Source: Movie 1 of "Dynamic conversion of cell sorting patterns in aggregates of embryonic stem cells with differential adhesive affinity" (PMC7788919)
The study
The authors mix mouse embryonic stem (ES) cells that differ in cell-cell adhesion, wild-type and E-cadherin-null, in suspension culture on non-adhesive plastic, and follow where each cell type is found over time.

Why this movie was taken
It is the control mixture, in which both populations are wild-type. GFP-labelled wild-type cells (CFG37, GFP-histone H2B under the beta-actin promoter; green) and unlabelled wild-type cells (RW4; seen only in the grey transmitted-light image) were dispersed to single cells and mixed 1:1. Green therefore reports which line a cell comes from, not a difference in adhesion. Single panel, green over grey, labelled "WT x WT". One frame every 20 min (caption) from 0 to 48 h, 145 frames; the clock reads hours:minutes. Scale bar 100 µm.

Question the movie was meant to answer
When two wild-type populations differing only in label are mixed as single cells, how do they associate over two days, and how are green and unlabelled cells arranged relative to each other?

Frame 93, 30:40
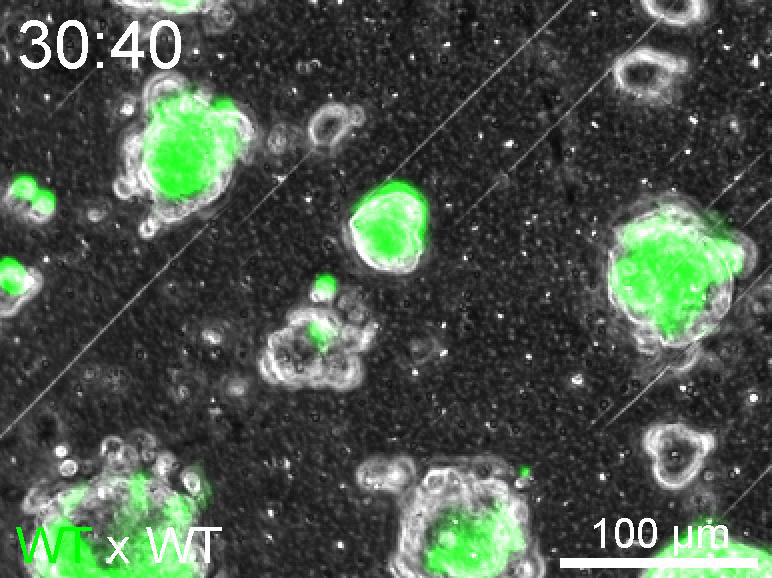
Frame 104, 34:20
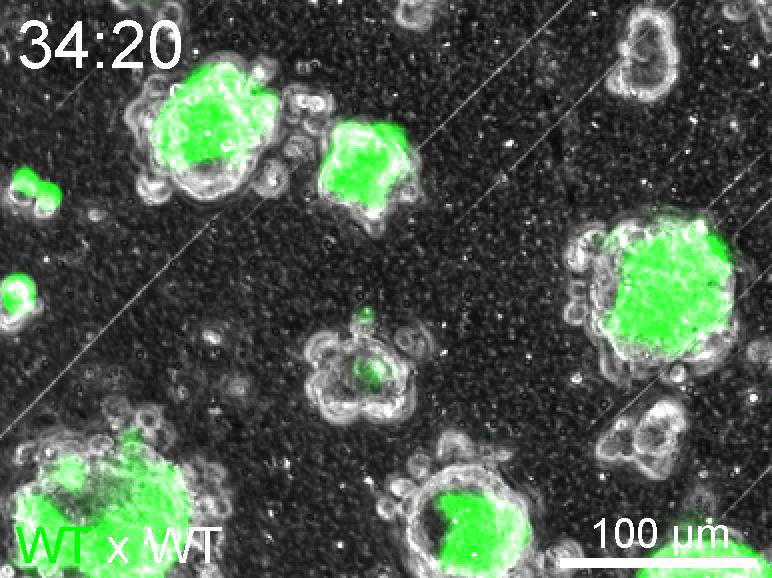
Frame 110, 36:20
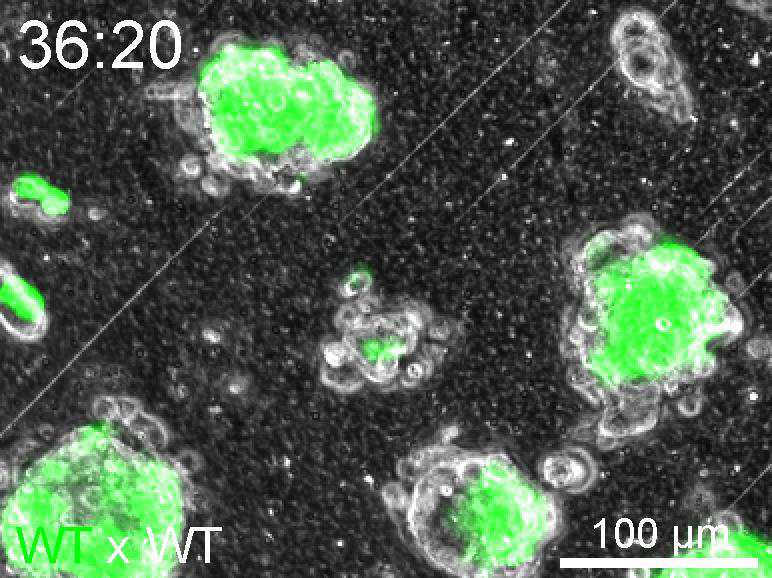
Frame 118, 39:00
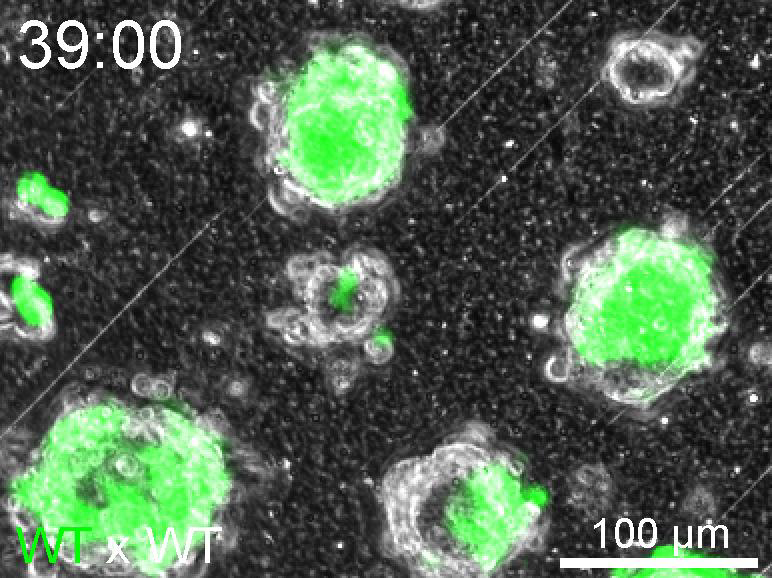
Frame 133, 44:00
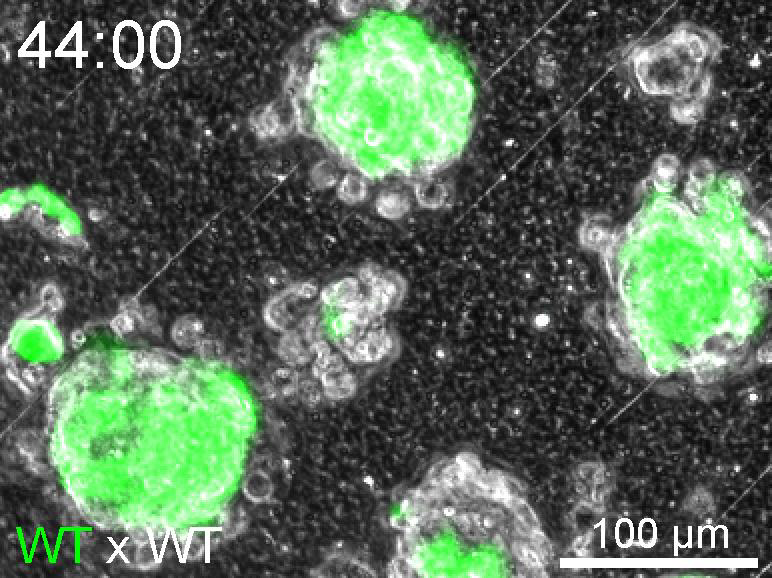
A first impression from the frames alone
Loosening at aggregate surfaces is biased by label: shed or lobed cells mostly lack GFP, while GFP-rich surface stays smooth. Seen: from about 30:00 the round bodies around the large aggregates nearly all lack visible GFP. Where one aggregate has both kinds of surface (upper aggregate 37:00-42:20, lower-middle aggregate 37:00-45:00), the unlabelled side is usually the lobed one and the GFP side the smooth one. The right-hand ball partly breaks the pattern at 43:40-44:00, when its GFP region also becomes lobed. Known: ES cells less fit than their neighbours can be eliminated by cell competition, and tension differences can put one line at the surface. Inference: the two nominally equal wild-type lines may differ in survival, compaction or cortical tension, which would matter because this mixture is the control. Dying cells that leak GFP, dim CFG37 cells, or debris trapped on late-arriving unlabelled blocks could give the same bias.

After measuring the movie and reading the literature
Loose cells around mixed clumps mostly lack label
In one field of a control mixture of two nominally equivalent mouse stem cell lines, 8 of 82 hand-picked loose or bulging bodies were visibly green late on, against 36 of 105 cells at the start, but whether these bodies were shed, dying or truly of the unlabelled line was not tested.

The tests that would settle this cannot be run here: no genotype, second label, death dye, label swap or pure-line comparison exists in the movies, and I did not track any body leaving an aggregate. What follows is about visible label in one field.

The first reader saw that late loose bodies lack GFP, and that unlabelled surfaces are lobed while GFP surfaces are smooth. The first part holds. After correcting registration, 8 of 82 hand-picked bodies were green (4/25, 4/28, 0/29), against 36 of 105 cells at time zero. The earliest late frame alone is not significant (p=0.09), and bodies are not independent. Around the mixed aggregates only, 7 of 61 were green, so nearby unlabelled clumps do not explain the deficit.

The second part fails its control. Green is displaced up and right by about 5-6 µm, half a cell, which distorts which rim looks labelled. Unlabelled rims were rougher in 15 of 20 aggregate-frames after correction, but equally in 15 of 20 with a deliberately wrong shift, and in 0 of 3 for the lower-middle aggregate that the reader cited. The offset does not make the loose-body bias, however: uncorrected, 11 of 82 were green.

Other movies are mixed. Movie 9, one control aggregate judged by eye, has an unlabelled lobed rim at 33-44 h that is largely smooth by 57-70 h. Both control confocal stacks show both labels at the surface.

The paper reports random WT x WT mixing with about 40-45% of GFP in the outer ring (Fig 3e) and surfaces that smooth with time. Its Fig 1e seems to show loose particles around pure WT-GFP aggregates too. The group's 2014 paper reports checkerboard mixing of the same lines. Neither, in what I read, mentions label of loose bodies. Figs 5-7 were not opened.

I favour, at about 45%, uneven assembly: aggregates in this field gained unlabelled rims and loosened there. An intrinsic line difference (about 30%) is a serious rival, resting on 7/61 and on one compact GFP ball versus one dispersing unlabelled clump. Missed CFG37 cells (about 15%) are plausible, since a stated 1:1 mix shows only 34% green at the start. Competition is unlikely (about 5%): one wholly unlabelled clump loosens by itself, the medium contained LIF, and p53-driven ES competition is reported absent in pluripotency. The low green fraction is seen; its cause is untested.

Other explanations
1) Contact-independent RW4/CFG37 difference in cohesion, compaction or survival (about 30%). For: 7/61 above; one nearly pure GFP ball stays compact to 34:00 while one unlabelled clump falls apart by 45-48 h; Movie 9 rim. Against: one clump of each, different size and time; smooth unlabelled surface later in Movie 9; no radial bias in confocal or Fig 3e.
2) Dim, dying or GFP-lost CFG37 cells read as unlabelled (about 15%). For: a nominal 1:1 mix shows only 36/105 green at start, so some CFG37 may already be missed; GFP varies strongly between cells; display is thresholded. Against: paper states 99% GFP-positive; left-edge GFP cells stay bright.
3) Cell competition with RW4 as loser (about 5%). Against: loosening of an unlabelled clump; LIF in the aggregate medium; p53-type ES competition absent while cells are pluripotent, though that is a different pair of cells.
Remaining 5%: other, including picking bias.

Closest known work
Nearest opened: PMC3925315 (passages): same RW4 + CFG37 control, checkerboard mixing at 2 days; loose cells not mentioned in passages read. PMC7788919 (source, opened): same lines and movie; roughness then smoothing, no WT x WT sorting. What is left as new: only the low green fraction among loose bodies in one field (8/82). PMC10820806 (passages): p53-null ES cells eliminate wild-type neighbours at differentiation, not while pluripotent; here both lines are nominally wild-type in LIF. Seen only as search openings, not opened: PMC8443275, PMC13179131, PMC10971546 (competition in pluripotent cells or gastruloids), PMC10403547 (tension-driven segregation).

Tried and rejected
Automatic circle detection placed many circles on background; replaced by peak detection at 00:00 and hand-picking late, so the two counts use different pickers. Phase segmentation of the pure-GFP ball merged with neighbours. Roughness test failed its wrong-way-shift control (15/20 vs 15/20) and is not used as support. The idea that channel offset makes bodies look falsely unlabelled was rejected by count: 11/82 green before, 8/82 after correction. General GFP bleaching rejected by left-edge cells.

